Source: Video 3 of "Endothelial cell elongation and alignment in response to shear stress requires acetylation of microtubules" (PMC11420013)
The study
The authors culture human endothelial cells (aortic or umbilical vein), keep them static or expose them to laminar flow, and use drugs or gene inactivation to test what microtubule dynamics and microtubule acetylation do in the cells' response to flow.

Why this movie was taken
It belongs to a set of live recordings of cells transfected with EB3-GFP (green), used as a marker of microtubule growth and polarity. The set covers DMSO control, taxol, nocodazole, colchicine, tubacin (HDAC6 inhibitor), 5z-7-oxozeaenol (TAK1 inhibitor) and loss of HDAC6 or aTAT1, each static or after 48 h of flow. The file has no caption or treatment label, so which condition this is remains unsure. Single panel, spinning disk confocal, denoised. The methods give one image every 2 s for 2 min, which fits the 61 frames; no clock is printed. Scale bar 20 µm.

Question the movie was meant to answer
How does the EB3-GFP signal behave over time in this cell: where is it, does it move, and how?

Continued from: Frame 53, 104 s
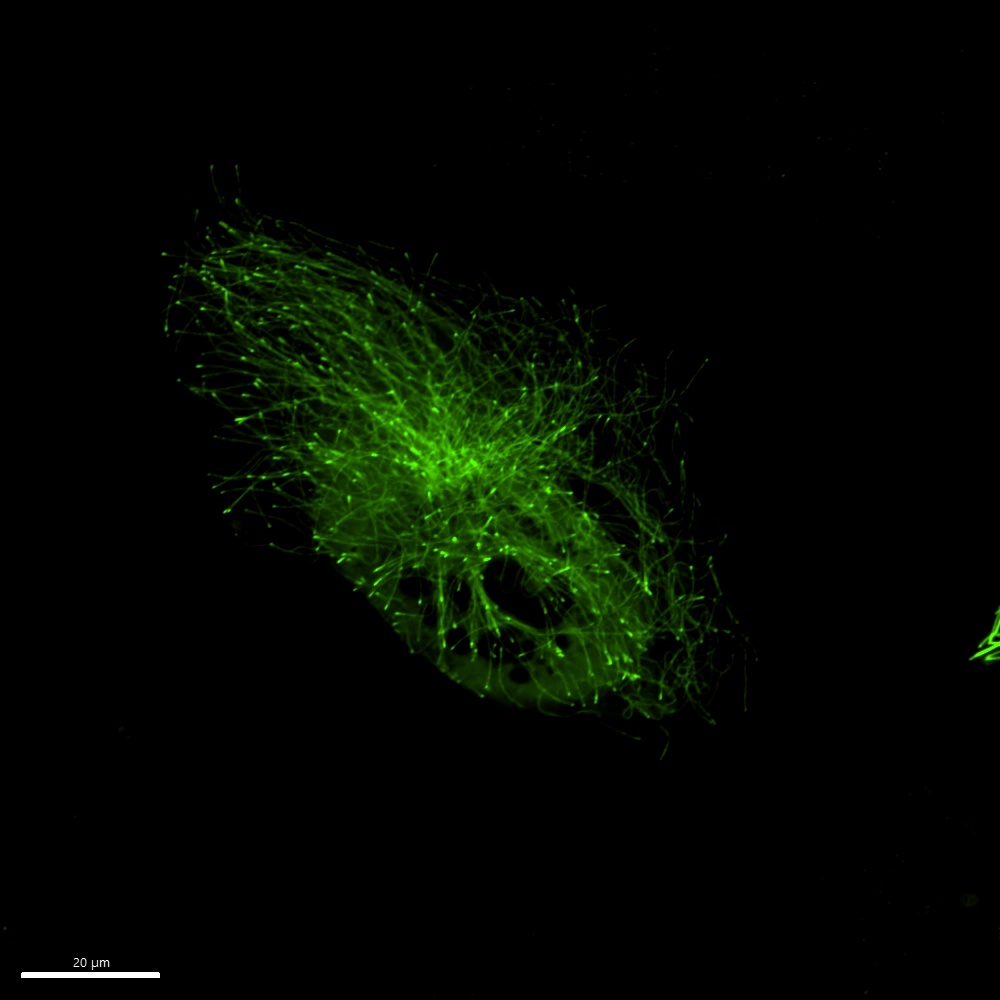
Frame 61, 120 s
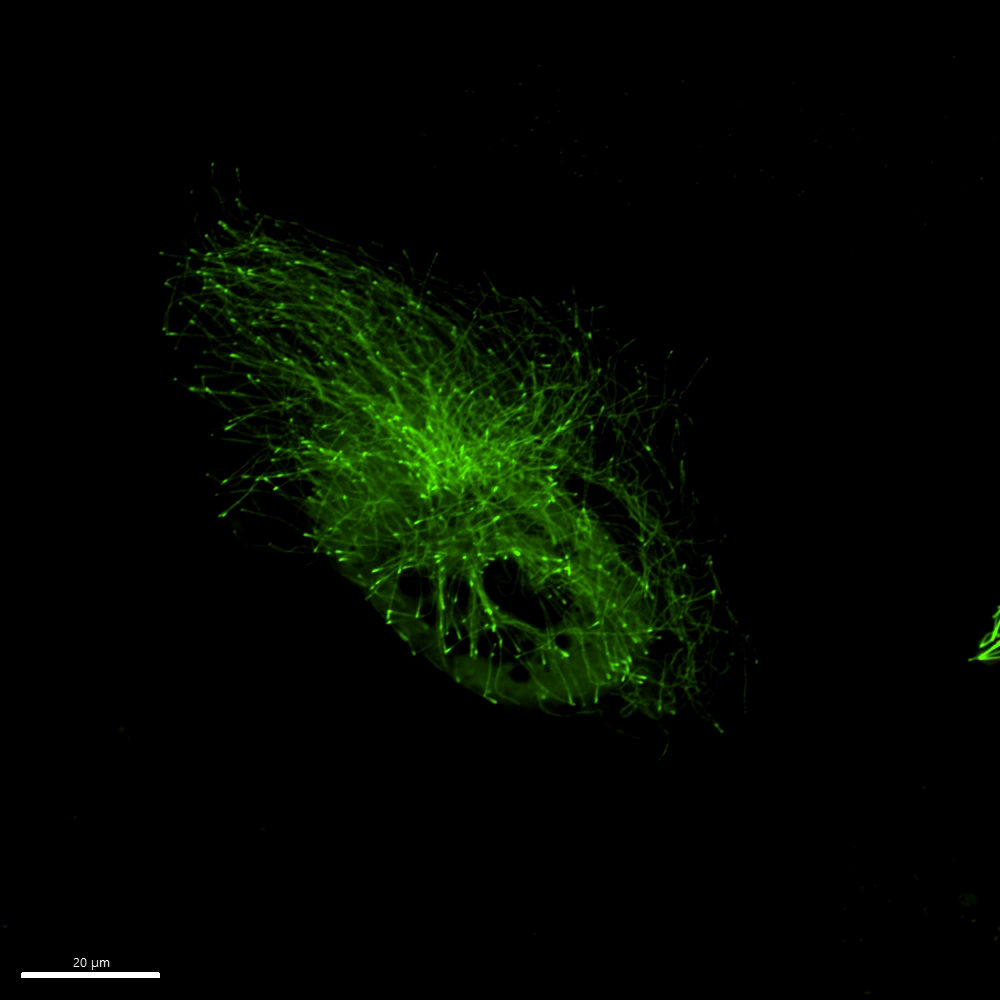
Plus ends are still adding tubulin in the last interval, a little faster at some sites, so growth shows no sign of running down over the 2 min. On the near flank of the long extension, one EB3-capped end moves outward by about 2 µm in 16 s (roughly 0.14 µm/s). Other ends on the same flank, below the rounded spaces and at the far margin gain about 1–1.5 µm (0.06–0.1 µm/s). At the extension's tip, one outermost end creeps about 0.4 µm and the other does not advance.

Lower on the near flank, one microtubule loses its cap near 112 s and then shortens by almost 3 µm, about 0.3 µm/s, while a nearby end that had shortened earlier regains a cap. At the far margin, a few caps fade while their filaments remain faintly visible, which suggests growth stopped without prompt depolymerization, though focus could contribute.

Overall, EB3 labels shafts and tips, and the tips move outward slowly and unevenly, with long pauses and occasional fast shortening, in an array that keeps its shape. The authors' untreated cells carry caps that run about ten times faster on average, so slowed assembly under nocodazole is the likeliest cause here. High EB3-GFP expression could add to it, and one cell per condition cannot settle how much.

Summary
Microtubules radiate from a bright central focus, probably the centrosome and the Golgi around it, and lengthen by adding tubulin at their plus ends. EB3 binds the recently added lattice, so an advancing cap reports growth. At 0 s EB3-GFP capped many ends and faintly coated the shafts. By 8 s most ends had barely moved, but by 24 s some on the near flank had gained 1–2 µm. Growth then continued unevenly: about half the caps moved less than 0.5 µm in 16 s, most growing ends made 0.05–0.14 µm/s, and rare runs beside the rounded spaces reached about 0.2 µm/s.

At the long extension's tip, one end gained roughly 5 µm over the movie while its neighbour stayed put; it stopped between 72 and 88 s, then crept on. Single ends also lost their caps and shortened by 2–3 µm within seconds, for example near 60–70, 74–80, 94–98 and 112–120 s. One on the near flank was rescued and regrew. The array kept its shape, so this is dynamic instability with slowed growth, long pauses and brief, fast loss. The authors' overview movie shows this same cell as static, nocodazole.

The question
EB3-GFP sits mainly at filament tips, with weaker signal along shafts and an intense centre where microtubules overlap. Many peripheral caps move outward slowly along the filaments, others stay in place, and some vanish before their microtubule shortens. Comparing 0, 24 and 56 s shows outward growth at the extension's tip; 72, 80 and 104 s show shortening and regrowth on the near flank. Caps here advance at a median of about 0.03 µm/s, against roughly 0.25–0.3 µm/s in the authors' untreated cells, static or after flow. The movie answers location and peripheral movement clearly, but central movement only partly, because crowding prevents matching of caps. The whole cell dims by about a third, so gradual fading of a cap is weak evidence on its own.

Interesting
1. EB3 stays at nearly stationary ends, including one on the flank opposite the near one, from 0 to 120 s. In other cells, 30–50 nM nocodazole slowed comets only modestly, from 0.33 to 0.24 µm/s, and shortened them (PMC8606533), and 100 nM roughly halved speed and lengthened pauses (PMC8657032). Here growth is far slower, yet caps stay long. EB3 overexpression or slow lattice maturation could preserve them. I am fairly sure of the persistence, unsure of its cause. Low-expression EB3 with labelled tubulin, FRAP and a nocodazole dose series would test this.

2. Neighbouring ends behave differently, although they share cytoplasm and drug: at the extension's tip one grows and one rests, and on the flank one shortens beside growing ones. Drug binding at single ends, local cortical capture or plus-end proteins may decide their fate. I am confident of the difference, less so of the cause. Imaging CLASP or cortical markers with EB3, then depleting CLASP, would test this.

3. Rounded EB3-free spaces persist, with microtubules passing through the strands between them. The authors' colchicine-treated cell also contains several smaller ones beside its nucleus. They may be vacuoles or macropinosomes, perhaps from stress, drug or transfection; this is tentative. Dextran uptake, membrane and nuclear dyes, and untransfected controls would help identify them.

